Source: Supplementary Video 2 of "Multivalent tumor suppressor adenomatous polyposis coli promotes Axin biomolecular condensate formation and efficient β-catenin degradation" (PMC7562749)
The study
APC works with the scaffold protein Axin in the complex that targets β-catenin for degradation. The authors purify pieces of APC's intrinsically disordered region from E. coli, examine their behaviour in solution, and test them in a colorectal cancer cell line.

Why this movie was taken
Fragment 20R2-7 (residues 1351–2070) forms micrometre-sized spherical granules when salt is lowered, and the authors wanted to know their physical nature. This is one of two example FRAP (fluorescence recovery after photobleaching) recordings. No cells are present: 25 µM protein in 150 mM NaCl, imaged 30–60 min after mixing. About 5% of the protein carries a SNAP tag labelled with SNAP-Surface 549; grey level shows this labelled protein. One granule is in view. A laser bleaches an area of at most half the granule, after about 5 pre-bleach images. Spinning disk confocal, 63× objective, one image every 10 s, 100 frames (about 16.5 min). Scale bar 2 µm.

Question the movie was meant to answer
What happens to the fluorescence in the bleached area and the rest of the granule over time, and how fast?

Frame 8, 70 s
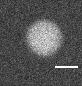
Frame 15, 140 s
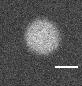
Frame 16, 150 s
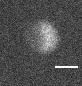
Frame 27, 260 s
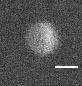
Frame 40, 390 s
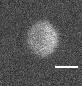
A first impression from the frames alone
The granule appears to shrink at the bleach, and the unbleached edge also moves inward. Frames: between 140 and 150-160 s the well-labelled outer edge of the unbleached half shifts toward the bleached side by roughly 0.1-0.2 µm. The bleached-side edge then reappears inside its old position, so the body is shorter across the bleach (about 2.7 against 2.9 µm). By eye the extent along the border also looks slightly smaller at 150-160 s than at 140 s and is regained by about 250 s, although Note 3 called it unchanged. Dimming of the bleached edge cannot move the bright edge on the other side. Inference: the light dose may contract or crosslink the network, expel solvent, or heat it briefly, so the bleach would be a perturbation and not only a reporter. Slow drift, already present before the bleach, or a focus step could explain part of it.

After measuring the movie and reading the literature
Bleaching laser shifts protein droplets, narrowing one
When a laser bleached half of each of two protein droplets, the bright, unbleached edge of both moved 0.1-0.2 µm toward the bleached side, but only one of the two also became measurably smaller, and that one slowly turned oval; the cause is untested.

Fluorescence recovery after photobleaching assumes that the laser changes only the dye. The first reader suspected that here the droplet itself shrank, with even its bright, unbleached edge moving inward. In this movie that is what the pixels show. It does not extend fully to the one other bleached droplet available, and the cause is untested: there is no mock bleach, graded dose, unlabelled contrast or z-stack.

Videos 1 and 2 share frame-to-frame jitter at zero lag and are bleached at the same frame, so I infer that they are crops of one field. That makes two bleached droplets and one unbleached neighbour, but one event. At frame 16 the main droplet's bright right edge moved 0.19 µm left relative to the neighbour and the other droplet's bright left edge moved 0.11 µm right. The gap between them, which drift cannot alter, changed by 0.31 µm, beyond every mock time point. Simulated unchanged droplets shift this edge outward. So the edge shift holds in 2 of 2.

Shrinkage holds in 1 of 2. The main droplet's section fell to 0.87-0.89 of its former area, and an outline moved without resizing fits worse than in simulated unchanged droplets; the simulations suggest a true loss of 6-12%. The other droplet is explained by displacement alone, and a 3% shrinkage on both axes would have been detected. Much of the apparent loss along the border is measurement bias.

Several measurements count against a simple contraction. The bright half did not brighten, although stray bleaching could hide that. The neighbour dipped slightly at the bleach, so a small focus change is possible; but a larger neighbour dip later came without shrinkage of the big droplets. The main edge kept creeping inward for five minutes, and the second droplet ended 8% larger.

The main droplet also became oval, but gradually: axis ratio 1.05 just after the bleach, 1.10 in the second minute, 1.19 at the end, while its partner was round. Unbleached fusing droplets round up within about two minutes. Hardening of the lit half could contribute; attachment to the glass explains the slow growth at least as well. One droplet cannot decide.

The paper plots only bleached-area intensity, with a half-time of 2.71 min; no passage found treats outline or position. Ultraviolet crosslinking is known to deform and stiffen DNA-peptide condensates, and half-bleaching work varies laser power without, in the passages read, reporting outlines. What remains new is a measured outline shift at a FRAP pulse, in two droplets of one field. A practical consequence, inferred: a fixed measuring area near such an edge would bias recovery.

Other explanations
1. Displacement toward the laser without contraction: sufficient for Video 1 (misfit 40, null 22-71); insufficient for main (174, null 33-52). As the main effect overall, about 0.45.
2. Stage drift: present at frames 14->15, but cannot move two bright edges of one field in opposite directions. About 0.03. This needs the same-field inference; Video 1's edge also stands against its own neighbour without it.
3. Focus step: the neighbour's small dip at the bleach (z -2.3 radius, -2.9 brightness) leaves room for a small one. Larger neighbour changes at frames 46-60 (radius -7%, brightness -14%) come without shrinkage of the big droplets. A single neighbour cannot exclude every geometry. About 0.12.
4. Dimming or fitting bias: explains much of the chord loss and puts the bleached edge 1-2 px in doubt; wrong sign for the bright edge. About 0.05.
5. Attachment or spreading on the glass as the cause of main's slow oval: open and perhaps likelier than hardening, about 0.5, because the oval grows gradually.
6. Ordinary ageing: the paper says droplets mature to a solid-like state over several hours, much slower than this; it could nevertheless slow rounding.

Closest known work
Nearest opened: PMC13183982 (passages). UV on PLL/dT40 condensates crosslinks DNA, lowers circularity, arrests fusion, raises viscosity. Same: light changes condensate shape and mechanics. Differs: 30-45 min UV, DNA, whole sample. 
PMC9758202 (passages): half-FRAP of condensates with varied laser power and bleach fraction. Same: geometry. Differs: intensity dip only; no outline movement in passages read.
PMC12080327 (passages): green laser pulls dyed drops toward itself. Same: motion toward the lit side. Differs: drops in air on a superhydrophobic surface, with evaporation and boiling.
PMC11733949 (opened): condensate volume methods, no match for bleach, FRAP or laser. PMC13716000: abstract opening only, infrared heating of PFKL condensates.
Left as new: a FRAP half-bleach of a protein condensate accompanied by a measured outline shift (2 of 2 droplets) and size loss (1 of 2). Ten searches of open titles and abstracts found no report of it.

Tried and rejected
Quadratic-intensity ellipse fit: exaggerates shrinkage, since its null also moved the bright edge inward by 1-2 px. Twelve-sector edges: unstable on the dim side. Raw main edge without drift correction: overstates the move. Chord along the border as sole evidence: mostly within bias. Densification of the bright half: not seen. Contraction of both droplets: rejected for Video 1. A permanent shape set at the bleach instant: rejected, the oval grows over minutes. Registered averages gave the same sizes as uninterpolated frames.

